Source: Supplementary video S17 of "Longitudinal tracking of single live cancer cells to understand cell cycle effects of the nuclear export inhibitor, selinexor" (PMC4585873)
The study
The authors film single human HT1080 fibrosarcoma cells carrying FUCCI cell cycle reporters, and follow each cell after adding selinexor, which binds the nuclear export protein exportin-1 (XPO1), or other cell cycle drugs.

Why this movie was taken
It is one of several single-cell examples from an unsynchronised culture given 1 µM selinexor. The cell to follow is in the centre of the field; neighbours are also visible. Single panel, phase-contrast (grey) with two nuclear reporters overlaid: red mKO2-hCdt1(30/120), present in G1, and green mAG-hGeminin(1/110), present from S phase until anaphase; both together (yellow/orange) mark early S phase. Widefield time-lapse, stated as one image every 10 min; 372 frames. A clock in hours, starting at 0 h, is printed at lower left. No scale is given.

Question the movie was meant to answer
What happens to the central cell's cell cycle reporters, shape and fate over time in selinexor?

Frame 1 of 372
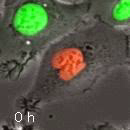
The central HT1080 cell is already crossing from G1 into S phase when selinexor tracking begins. Its nucleus is dominated by mKO2-hCdt1, but geminin reporter is just detectable in it, well above the level in nuclei carrying Cdt1 alone. Two neighbours carry only mAG-hGeminin and so lie between S phase and anaphase, as expected of an unsynchronised culture.

The reporters read out two ubiquitin ligases. In cycling cells, SCF-Skp2 destroys the Cdt1 fragment as S phase begins, and APC/C-Cdh1 destroys the geminin fragment from late mitosis through G1 (PMC10958192). Faint geminin beside strong Cdt1 therefore suggests that APC/C-Cdh1 is shutting off, which makes this cell G1/S or very early S phase.

Selinexor blocks XPO1, which normally carries proteins with nuclear export signals out to the cytoplasm. In other cancer cells, p53 and FOXO then build up in the nucleus (PMC4171616), where they can halt the cycle or promote death. The movie tests whether this cell completes S phase and divides, stalls or dies.

For now the cell is flat, spread and attached, with no blebbing or shrinkage. Its nucleus is deeply indented but intact, and the small dark patches inside are probably nucleoli. The notch, already there at 0 h, probably predates any drug effect.

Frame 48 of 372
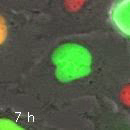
The central cell completes the switch into S phase in selinexor, so the drug did not stop it at this boundary. Geminin reporter climbs from its faint start, overlaps strongly with Cdt1 through 3 h and keeps brightening to 7 h, while Cdt1 falls to about a sixth by 4 h and to background by 5 h. This order fits APC/C-Cdh1 shutting off first, letting geminin build up, then SCF-Skp2 clearing Cdt1 as replication begins. Geminin was rising at 0 h, so the cell was probably already committed before any retained p53 or p21 could act. The handover takes about 4.5 h, against roughly 1.5-2 h in companion cells without active drug, so S-phase entry may be slowed.

The nucleus also enlarges by about half and its notch becomes shallower, as expected with replication and protein import; blocked export or flattening could contribute. The reporters do not show the rate of DNA synthesis, so stalled replication remains possible.

A geminin-positive neighbour rounds up at about 3 h, then loses its geminin within half an hour, and two dim Cdt1-positive nuclei appear there by 5.5 h. It probably divided into G1 daughters, so selinexor does not promptly block a cell already near mitosis.

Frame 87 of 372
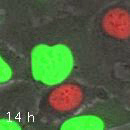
The central cell stays in S or G2 throughout this interval: geminin reporter fills the nucleus from 7 to 14 h and Cdt1 reporter does not return. APC/C therefore probably remains off, with neither mitotic exit nor a return to G1. The geminin signal reaches display saturation by about 9 h, so later gains cannot be read.

The nucleus enlarges by a further quarter, reaching about twice its starting area by 14 h. Companion nuclei without active drug grow 1.7- to 2-fold before dividing, so this much growth fits ordinary replication and import. Its main notch travels about a quarter turn between 9 and 12 h, so the nucleus probably rotates within the spread cell, driven by the cytoskeleton. It neither rounds for mitosis nor blebs.

More than 14 h of geminin already exceeds the 10-11 h from geminin onset to division in those companions, so S/G2 is probably delayed, though not proven arrested.

A second geminin-positive neighbour rounds up near 8 h, spreads again as its geminin fades, and a dim Cdt1-positive nucleus appears in its place by 9 h and brightens. It probably left mitosis into G1, so mitotic exit and reporter synthesis both still work under selinexor.

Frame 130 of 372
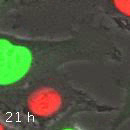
The central cell remains in S or G2. Its nucleus stays full of geminin reporter to 21 h with no Cdt1 return, so APC/C probably remains off. That makes about 21 h of geminin, twice the 10-11 h of companion cells without active drug and longer than the whole 15-16 h cycle of the untreated one, so delay or arrest is now the better reading. Retained p53 or p21, or replication stress, could be responsible, but the reporters cannot identify the block.

The nucleus enlarges slightly by 16-19 h, suggesting growth without division. It shifts back and forth before moving away from the centre by 21 h, and neighbours shift differently, so cell or nuclear motility probably persists. The adjoining Cdt1-positive nucleus presses against it at 17-19 h; the double signal there is optical overlap, not early S phase. That neighbour brightens while staying in G1, consistent with a prolonged G1.

Another geminin-positive neighbour is rounded and phase-bright from about 19 to 21 h, more than 1.5 h, with no division seen. Companion cells round for about an hour or less before dividing, so a slowed mitosis or a dying cell is more likely than a normal mitosis; its mixed signal at the end is probably overlap with Cdt1-carrying nuclei beneath.

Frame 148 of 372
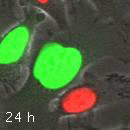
The central cell remains held in S or G2, now with about 24 h of continuous geminin reporter. Its nucleus stays filled to 24 h with no Cdt1 return, so APC/C probably remains off. The nucleus shows no clear further enlargement, which hints that growth has slowed. It stays intact and the cell neither rounds nor blebs, so this is a delay or arrest in a living cell, though the reporters cannot separate stalled replication from a G2 block.

The nucleus moves back toward the centre while keeping its notch orientation, with none of the earlier rotation.

The adjoining Cdt1-positive cell remains in G1 and slides along the central cell's border. Its nucleus lengthens from about 22 h, probably because the cell stretches as it migrates. A neighbour at the field edge carries both reporters at 22-23 h, so it is probably entering S phase, suggesting that selinexor has not closed this step in every cell.

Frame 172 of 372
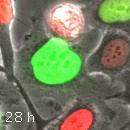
The central cell is still held in S or G2, now with about 28 h of geminin reporter. Cdt1 reporter has not returned and the cell has neither rounded nor blebbed, so APC/C probably remains off. By 28 h its intact nucleus bulges into a lobe, perhaps shaped by cytoskeletal pull or crowding. Its nucleoli stand out more, but the phase image brightens at the same time, so this need not be a change in the nucleus. The lobe's pale tip probably reflects overlap with a bright cell.

Neighbours respond differently. One carrying both reporters shifts toward geminin from 25 to 28 h, consistent with S-phase entry. Another, pressed against the central cell, goes the other way: between about 26.5 and 28 h its geminin falls to roughly a quarter while its Cdt1 signal rises, and it never rounds or divides. That suggests APC/C reactivation and a return to a G1-like state without mitosis.

A rounded, phase-bright, ragged Cdt1-positive cell appears over the lobe at 28 h, absent 10 min earlier. Mitotic cells normally carry geminin until anaphase, so it is more likely a dying, loosely attached cell that drifted in.

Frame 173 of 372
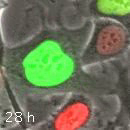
The rounded Cdt1-positive cell has left the field, while the central cell stays attached and held in S or G2. It was present for a single time point, and no fragments or re-spread Cdt1-positive nucleus remain where it sat, so it was probably a loose cell drifting past. That fits the earlier reading of a dying cell, although healthy rounded cells can also come loose.

The lobe's pale tip vanishes with that cell, supporting overlap, but the lobe itself persists. It therefore belongs to the central nucleus and does not need that cell pressing on it. The nucleus still carries strong geminin reporter with no Cdt1 return, and the cell neither rounds nor blebs.

The remaining nuclei shift by different amounts and the cell borders are rearranged, more than usual for 10 min. Part of the shift is shared by neighbours on different sides, as expected if the central cell itself moved, though disturbance of the dish is also plausible.

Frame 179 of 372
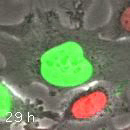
The central cell remains held in S or G2 at about 29 h of geminin reporter, still attached, with no mitotic rounding, blebbing or return of Cdt1. Its nucleus keeps its size and the pattern of its phase-dark nucleoli, so it neither grows visibly nor rotates. The cleft beside the lobe sharpens by 29 h, which suggests local pull or pressure on the nuclear envelope. Its persistence supports a lasting change of nuclear shape, not the start of fragmentation.

The surrounding cells keep rearranging. The strongly Cdt1-positive neighbour closes on the central nucleus over the first half hour and then holds there. A thick, phase-bright margin separates the two, probably a ruffle or raised edge, so this cell remains motile while in G1. The dim Cdt1-positive neighbour moves away, and broad flat cytoplasm now flanks the central nucleus, perhaps because that cell spreads as its neighbours withdraw. Part of the displacement is shared across the field, so it is not all migration.

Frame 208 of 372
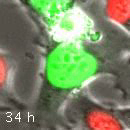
The central cell is still held in S or G2, now after about 34 h of geminin reporter, while cells around it appear to be dying. Its nucleus keeps its size, sharp edge and nucleoli, and Cdt1 reporter does not return, so the envelope is probably intact and APC/C off.

Several rounded, phase-bright cells, most with geminin and one with both reporters at 32 h, cross this area between 30 and 33 h, several of them for a single time point, so they are probably loose. At 33 h a geminin-positive neighbour whose nucleus was still compact and smooth becomes ragged and phase-bright within about 10 min, beside the lobe, with small round bodies at its edge by 34 h. Rounding with geminin also fits mitosis, but this outline favours death with blebbing. Death is therefore probably not confined to G1, though selinexor's role is unproven here.

The central cell's cytoplasm narrows at 33-34 h as smooth, bright-edged, apparently cell-free gaps open beside it, suggesting retraction. Faint geminin haze there could be thicker cytoplasm, slight leakage or glare. Apparent smoothing of the lobe is partly overlap with the dying cell.

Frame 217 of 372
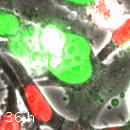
The central cell remains held in S or G2 at about 36 h of geminin reporter, with an intact nucleus and no Cdt1 return, rounding or blebbing. Broad, granular cytoplasm spreads beside its nucleus again by 35-36 h, so the earlier narrowing was probably reversible retraction, not the start of death. The indentation beside the lobe is visible again, supporting overlap as the reason it seemed to smooth out.

The ragged geminin-positive neighbour stays pressed against that nucleus and has not divided after about 2.5 h. Death still fits best, although a prolonged mitosis remains possible. A second rounded, phase-bright cell with Cdt1 signal appears nearby at 36 h, where its reporter argues against early mitosis, so it too may be dying.

An elongated Cdt1-positive cell slides along the central cell's border around 35 h, showing continued motility in G1. Small round, dark bodies lie nearby, some in bright-edged areas without cytoplasm, so they are probably debris from dead cells.

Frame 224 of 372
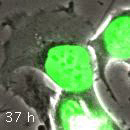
The central cell appears to migrate between its neighbours while still held in S or G2, and its nucleus deforms to fit. Around 36 h the nucleus loses its side indentation and lengthens between two bright edges, then becomes compact again by 37 h beside broad, flat cytoplasm. Most neighbours stream past the same way, as expected if the view follows a moving cell, although field drift could contribute. Cytoskeletal pulling and release from crowding probably reshape the nucleus. The lobe, which held for about 8 h, now looks reversible.

About 37 h of geminin reporter, with no Cdt1 return, still fits prolonged arrest. The smooth nuclear edge and distinct nucleoli argue against mitotic breakdown or fragmentation.

The phase-bright geminin-positive neighbour is left behind, still undivided after about 4 h, which further favours death over normal mitosis. A smaller geminin-positive cell slides past, showing that motility also persists in S or G2.

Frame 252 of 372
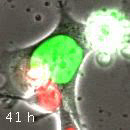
The central cell remains held in S or G2, now with about 42 h of geminin reporter and no Cdt1 return, but it is drawing in its cytoplasm. Broad at 37-38 h, the cytoplasm becomes concave-edged strips anchored at narrow points by 41 h beside smooth, apparently cell-free areas, suggesting that contractility outweighs spreading. The nucleus elongates at 39 h and then becomes compact again. Its nucleoli look less distinct, perhaps because it thickens as the cell retracts. Its edge stays intact, without mitotic rounding or blebbing.

A Cdt1-positive cell crawls around and partly over the central nucleus from 38 to 40 h, so the mixed signal there is overlap and that cell stays motile in G1.

A large geminin-positive neighbour is still flat at about 41.7 h; within about 10 min a rounded, blebbing geminin-positive cell occupies that side. It is probably the same cell, and so sudden a change favours abrupt death from S or G2, though mitosis is not excluded. A phase-bright, Cdt1-tinged body also covers part of the central nucleus at that moment and is probably loose.

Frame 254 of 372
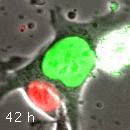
The central cell remains held in S or G2, with geminin reporter filling an intact nucleus, no Cdt1 return and no rounding or blebbing. The phase-bright body is gone within about 10 min, taking the mixed signal with it, which confirms overlap. It was probably loosely attached. The uncovered nucleus has a shallow notch facing the Cdt1-positive cell, and broad granular cytoplasm beside it, so retraction is not steadily progressing. The nucleoli are seen by phase contrast through saturated reporter, so their contrast says little about reporter level.

The blebbing geminin-positive neighbour quickly loses its large blebs and becomes a smoother, compact body. A small geminin-positive fragment first sits at its edge, then lies apart. The blebs probably retracted or pinched off, and reporter in the fragment suggests the nuclear contents have escaped. With no division seen, this strengthens the case for apoptotic-like death, although mitotic cells can also bleb.

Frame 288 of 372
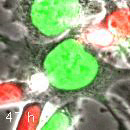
The central cell remains held in S or G2 after about 48 h of geminin reporter, while the neighbour dying beside it breaks up. That neighbour's compact mass becomes ragged by 43 h and gains round geminin-positive bodies through 44 h, then is gone by 45 h, leaving small bodies nearby. Fragmentation without two daughters makes apoptotic-like death much more likely than mitosis, so its smoothing at 42 h was probably a pause in blebbing, not an end to it.

The central nucleus flattens into an oval at 45 h, when its cytoplasm is narrow and a Cdt1-positive cell presses against it. It is broader again by 46 h, its notch replaced by a shallow shoulder, so this deformation is also reversible. Its edge stays smooth, with no Cdt1 return, rounding or blebbing.

Two Cdt1-positive neighbours slide past each other, still motile in G1. By 47 h phase-bright bodies, one edged with Cdt1 signal, crowd the central cell; they may be further dying cells or debris.

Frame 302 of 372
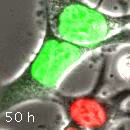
The central cell is still held in S or G2, at about 50 h of geminin reporter, but its body is being pulled into narrow, tensioned arms. By 50 h its cytoplasm runs between smooth, apparently cell-free areas as concave strips with bright edges, much as at 41 h, so contractility probably outweighs spreading again.

Its nucleus meets a geminin-positive neighbour's at 48-49 h and briefly looks notched where they overlap. It then lengthens and becomes concave along the free cell edge, as expected if edge tension squeezes it. A distinct border separates the nuclei by 50 h, so this is contact, not division or fusion.

A sharp nuclear outline argues against envelope breakdown. Faint geminin-channel signal now marks the stretched cytoplasm but not the bare areas, making glare alone less likely; low-level reporter or autofluorescence could explain it.

A Cdt1-positive neighbour crawls past, and its elongated nucleus rounds, showing continued motility in G1. Two phase-bright bodies come and go, probably loose dying cells or debris.

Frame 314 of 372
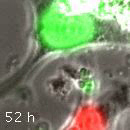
The central cell remains held in S or G2, with about 52 h of geminin reporter and no Cdt1 return, while dying cells and debris gather around it. The adjoining geminin-positive cell, spread and intact at 50 h, is replaced within about 10 min by a phase-bright, geminin-positive mass on that side. The neighbour probably rounded up and died abruptly. By 52 h the mass is large, ragged and speckled with reporter, which favours a clump of fragmenting cells over mitosis.

The central nucleus loses its concave side and becomes rounder by 51 h, then oval against the mass. A thin cytoplasmic strand between bare areas also disappears, so a stretched arm probably retracted or broke and relieved tension. Nucleoli blur, perhaps through thickening or focus, but there is no clear fragmentation.

Round bodies with small, condensed reporter-positive cores land on bare dish and are mostly gone 10-20 min later, leaving debris, so they were probably drifting dead cells. The Cdt1-positive neighbour's mixed signal clears too, indicating overlap, not S-phase entry.

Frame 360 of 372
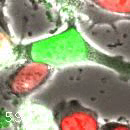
The central cell remains held in S or G2 to nearly 60 h of geminin reporter, and it outlasts the dying mass against it. That mass overlies more of the nucleus until about 56.5 h, then mostly clears within about 10 min, leaving reporter-speckled debris. The uncovered nucleus is sharp-edged with no Cdt1 return, so contact with dying cells did not visibly trigger death or mitosis.

The nucleus has become smaller as well as narrower: its projected area is about a quarter below its value at 46-47 h by 58-60 h. It is four-sided by 57 h and points into a cytoplasmic arm by 59 h. Tension along the concave cell edges probably squeezes it; loss of volume is possible but cannot be told from a projection. Faint geminin-channel signal persists in the arms, again favouring low-level cytoplasmic reporter or autofluorescence over glare.

A Cdt1-positive neighbour crawls up to the central cell, trailing a thin tail at 56-57 h, then turns along its border by 59 h. Its dimmer Cdt1 signal could reflect flattening or lower reporter; without geminin gain, S-phase entry is unsupported. Phase-bright, reporter-positive bodies at 58-59 h are probably more dying cells.

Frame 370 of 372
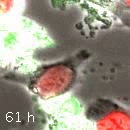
The central cell probably dies at about 60.5 h, directly from its prolonged S or G2 arrest after some 60 h of geminin reporter. It is still flat, with a sharp-edged nucleus, at one time point; within about 10 min its cytoplasmic arms have retracted and a ragged, phase-bright mass occupies its place. Geminin signal breaks into elongated patches, then by 61 h is mainly a small core among speckles, as expected of a condensing or fragmenting nucleus, though halo obscures detail.

Bubble-like blebs at the edge favour apoptotic-like death. Mitosis also rounds cells, but in the untreated companion the rounded cell stays smooth with geminin evenly spread before it splits, and here no daughters or Cdt1-positive return appear. A companion cell in selinexor goes through much the same collapse from S/G2 at about 39 h. The collapse itself falls between frames, and a ragged geminin-positive body that arrived just before it may contribute to the mass. Over the next hour the mass shifts off its original site, consistent with failing adhesion.

The adjoining Cdt1-positive cell stays attached, its nucleus intact and thin arms exposed. A second Cdt1-positive cell crawls over the dying cell; its mixed signal is probably overlap. The death trigger is not visible.

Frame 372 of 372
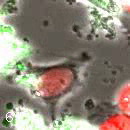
The central cell's remains show no recovery as the movie ends, which supports death from the prolonged S or G2 arrest. The geminin-speckled masses change shape and pull back from the Cdt1-positive survivor within 20 min, and small dark or geminin-positive bodies lie loose on the bare dish. Fragmentation and failing adhesion would explain this, though drift contributes, and I can no longer assign each fragment to the central cell. No geminin-filled nucleus re-spreads and no daughters appear, so late mitosis is unlikely.

The Cdt1-positive neighbour now at the centre stays attached, with a smooth oval nucleus, a distinct nucleolus and a thin arm uncovered as the debris moves off. Its mixed signal leaves one edge and appears at another, following the debris, so it is overlap, not S-phase entry. A further Cdt1-positive body appears at the field edge, perhaps a rounded cell.

In the same drug, one cell caught at the G1/S switch went on into S/G2, stalled for about 60 h in all and died, while this neighbour survives in a G1-like state; arrest stage alone may not explain that difference, since Cdt1-positive cells also seemed to die.

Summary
FUCCI reports two ubiquitin ligases: SCF-Skp2 destroys the Cdt1 fragment as S phase begins, and APC/C destroys the geminin fragment from late mitosis through G1. Selinexor blocks XPO1; in other work, cargoes such as p53 and FOXO then build up in the nucleus (PMC4171616).

The central HT1080 cell starts flat and already at the G1/S switch, with strong Cdt1 and faint, rising geminin. Cdt1 is gone by about 5 h, so the cell enters S phase, probably already committed when the drug arrived. Geminin then persists to about 60 h without visible mitosis or Cdt1 return, indicating prolonged S/G2 arrest with APC/C probably off. Two neighbours appear to complete mitosis at about 3.7 and 8.5 h, so the drug does not promptly block cells already near division.

The nucleus doubles in projected area by 14 h and reaches about 2.7 times its start by 29-33 h. From about 36 h it deforms reversibly, the cytoplasm draws into tensioned arms by 41 and again by 50 h, and by 58-60 h the nucleus is about a quarter smaller. At about 60.5 h, within 10 min, a ragged, blebbing mass with fragmented geminin signal replaces the cell. Several neighbours also appear to die, while others stay attached and motile in a G1-like state.

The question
The movie answers this largely, but its ending only partly. The reporters are clear: Cdt1 with faint geminin (frame 1), both reporters, then geminin alone (through frame 48), and geminin throughout the later frames (87–360). The cell is flat at first, its nucleus large and lobed at 28 h (frame 172), and its body stretched between bare areas at 50 h (frame 302).

Its fate is most likely apoptotic-like death, directly from S/G2, without division (frames 360–372). The collapse falls between frames and merges with other debris, so death is inferred. Companion cells, one untreated and one in the weakly active analogue KPT-301, divide 10-11 h after geminin appears, and another selinexor cell dies from S/G2 in the same abrupt way, at about 39 h. This fits a drug effect, but single cells cannot prove it, and FUCCI cannot separate S from G2.

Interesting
1. A neighbour lost about three quarters of its geminin between 26.5 and 28 h while its Cdt1 rose, without rounding or dividing. APC/C reactivation in an undivided cell could return it to a G1-like state with replicated DNA. Confidence is moderate: it can be followed from frame to frame, but its earlier history is out of view. Tracking a wider field, adding a histone marker and measuring DNA content would test this.

2. The central nucleus outgrew a normal S/G2. Companion nuclei without active drug grow 1.7- to 2-fold before dividing, so the doubling alone is expected; the further third, gained between 14 and 29 h, is not. Continued growth during delay, extra replication, retained XPO1 cargo or flattening could explain it. EdU pulses, DNA content and confocal nuclear volume, with an export-resistant XPO1 mutant as control, would separate these.

3. The central cell outlasted hours of contact with dying neighbours, and a Cdt1-positive neighbour survived beside its remains. Death may depend more on each cell's internal state, such as p53 level or DNA damage, than on contact. Confidence is moderate for the survival, low for this explanation. Live p53 and caspase reporters in sparse and crowded cultures would test it.

